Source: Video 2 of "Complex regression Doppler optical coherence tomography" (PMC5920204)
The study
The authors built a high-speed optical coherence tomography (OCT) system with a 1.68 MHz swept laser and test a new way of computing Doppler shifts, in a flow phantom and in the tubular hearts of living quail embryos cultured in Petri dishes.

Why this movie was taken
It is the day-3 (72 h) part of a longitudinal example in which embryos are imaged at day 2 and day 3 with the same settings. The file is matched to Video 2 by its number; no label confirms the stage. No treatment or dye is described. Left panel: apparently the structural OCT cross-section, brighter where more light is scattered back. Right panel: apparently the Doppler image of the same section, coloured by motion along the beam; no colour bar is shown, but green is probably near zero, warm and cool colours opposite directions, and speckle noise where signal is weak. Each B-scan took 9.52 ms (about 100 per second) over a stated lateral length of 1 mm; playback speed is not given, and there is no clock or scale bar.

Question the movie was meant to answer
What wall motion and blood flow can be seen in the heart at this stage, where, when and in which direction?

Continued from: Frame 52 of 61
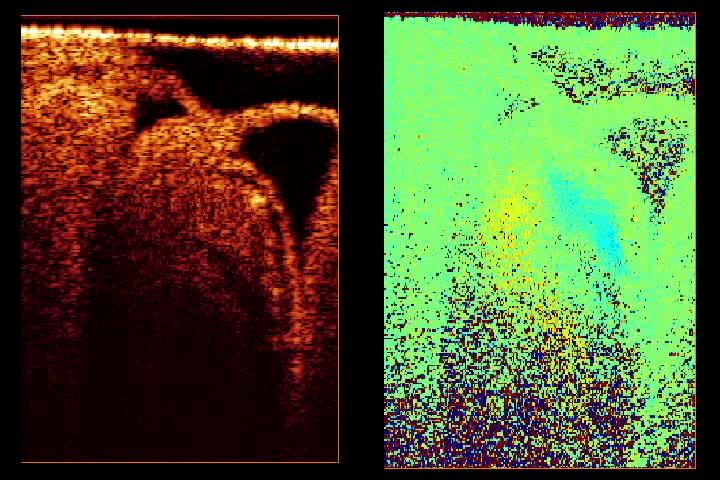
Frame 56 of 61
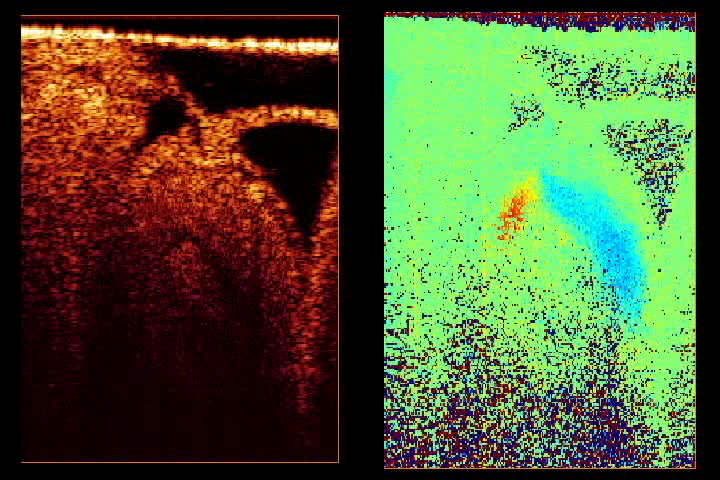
The strong push of the beat returns for the fourth time, and the trailing end of the pulse is now sweeping toward the bend. Flow first picks up in both limbs, most in the outer stream, whose shift nearly doubles near its middle; axial flow then jumps in both together. So abrupt a rise still favours active contraction upstream, out of clear view. The outer stream's fastest zone next shifts farther down the limb before easing, as if the pulse were travelling away from the bend, although the steeper beam angle there could exaggerate this.

The shorter limb's stream meanwhile disappears from its deep end upward, leaving a small, still fast patch at the bend. It is probably emptying behind an advancing contraction. The apex flattens and draws in as its fluid pocket deepens, with a faint wall shift of the outer stream's sign, so squeezing begins before flow stops.

Downstream, blood fills the lumen and the endocardial spot lies against the myocardium, with the jelly between them nearly invisible. This matches frame 40, sixteen frames earlier.

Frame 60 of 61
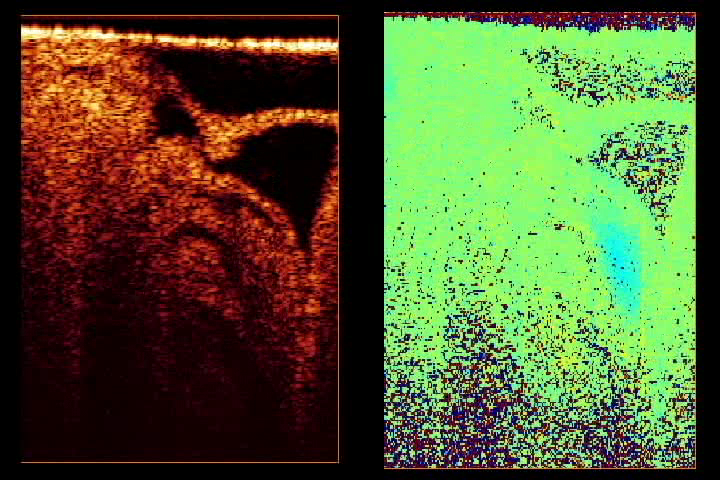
The bend has squeezed shut for the fourth time, and the closing front is now pushing the last blood down the outer limb. The shorter limb's stream weakens and vanishes first. The outer stream then fades and clears from the bend, leaving a narrower, deeper streak of unchanged sign whose shift recovers slightly, as expected if active squeezing continues, though beam angle could contribute.

As flow drops, the apical wall bunches and pulls away from the covering tissue, opening a thin slit between the flanking fluid spaces. The tube is therefore probably only touching that tissue and free to slide in pericardial fluid. The dark lens of probable jelly opens and lengthens beneath the myocardium while the inner crescent sharpens, again narrowing the lumen between them.

The reversed patch in the shorter limb is not clear this time. In the three earlier closures it showed clearly in only one frame, so it may have fallen between frames rather than been absent. A weak opposite-sign patch deep to the crescent is probably the next inflow starting. This matches frames 29 and 45, so four closures keep the same order.

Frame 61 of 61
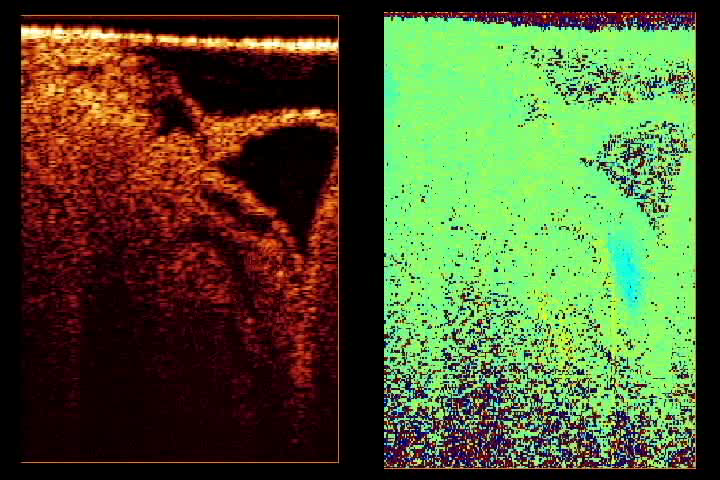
The outer limb is still being squeezed empty as the next inflow begins on the far side of the closed bend. Its stream retreats further from the bend and narrows, yet its shift holds, again favouring active closure over passive run-down. The myocardium straightens beside an enlarging fluid space, and the dark lens of probable jelly thickens and lengthens while the inner crescent extends deeper, leaving a thin endocardial band between them.

A faint strip of opposite sign beside the stream runs straight along the beam and past the stream's deep end, so it is more likely a phase artefact than recoil or backflow. The weak patch deep to the crescent persists, matching the start of earlier fillings. The apex rises, its fluid pocket shrinks and the slit beneath the covering tissue closes, so that separation was brief.

The movie therefore ends mid-closure, as at frames 29 and 45. Across four surges, blood rises in the shorter limb, turns and descends in the outer one, as judged by matching signs in visibly rising and sinking wall, and sustained backflow is never evident.

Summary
The three-day quail heart tube appears to move blood by sequential squeezing around a bend, with cardiac jelly probably helping to seal the valveless lumen. The opening frame already shows flow in both limbs. Blood then repeats a cycle of about 16 frames. Inflow builds through the deep and shorter-limb streams, rounds the bend and reopens the outer limb (around frames 18–20, 34–36 and 50–52). Inflow then wanes while the outer stream levels off and lengthens, before a stronger push accelerates both limbs (outer stream peaking near 7, 23, 39 and 54–55), probably from upstream contraction that is not resolved. The bend then folds shut: the shorter limb's flow stops first, and the outer stream narrows and retreats deeper (11–14, 27–30, 43–46 and 60–61). Probable jelly thickens beneath the myocardium during closure and thins as blood distends the lumen. The next inflow often begins before the outer limb is empty. The movie ends mid-closure. True seconds are unknown: 16 frames at 100 per second would mean about six beats per second, against about 2.5 in the chick heart at a similar age (PMC3402486), and frames 32 and 33 repeat one image.

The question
The movie answers most of it. Blood moves oppositely along the beam in two limbs joined at a bend. Frames 18 and 34 show inflow leading, 7, 23, 39 and 55 the strong push, and 46 and 61 the last outer-limb streak. Closure runs from the bend down the outer limb. The outer wall rises and bulges during filling and straightens during emptying; the apex rises during filling, then sinks and folds from the strong push into closure. Wall Doppler is faint but follows the visible motion of the apex: rising tissue has the shorter limb's sign and sinking tissue the outer stream's. Without a colour key, this still indicates that blood rises toward the surface in the shorter limb and descends in the outer one. Chamber identity, true speed, cross-beam flow and real timing remain unresolved.

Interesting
1. Flow comes in two steps, with gentle filling, a waning of inflow and then a stronger push through both limbs. This could reflect successive upstream segments contracting, or passive filling followed by an active one. The repetition is clear; the cause is a guess. Gated 4D OCT with optical mapping of voltage or calcium could relate each step to electrical activation.

2. Inflow starts while the outer limb is still emptying (frames 29, 46 and 61), as if apposed jelly layers separate the two streams like a valve. In the chick outflow tract, cushions meet and close the lumen from the ventricular end onward (PMC3402486). I am moderately sure of the overlap, but the deep signal is weak and the jelly is identified only by low scattering. Local hyaluronidase, with multi-angle Doppler and histology, could test whether losing jelly causes backflow.

3. The outer myocardium swings outward before flow visibly returns to that limb, but in the same frame as inflow jumps upstream (frames 17 and 49). Jelly recoil has been proposed to refill tubular hearts by suction (PMC6463132), yet here pushing by incoming blood fits as well. Confidence in recoil is low, since neighbouring segments could displace the wall and cross-beam flow is missed. Pressure recordings on both sides of the bend, alongside wall-strain imaging, could distinguish suction from upstream pushing.

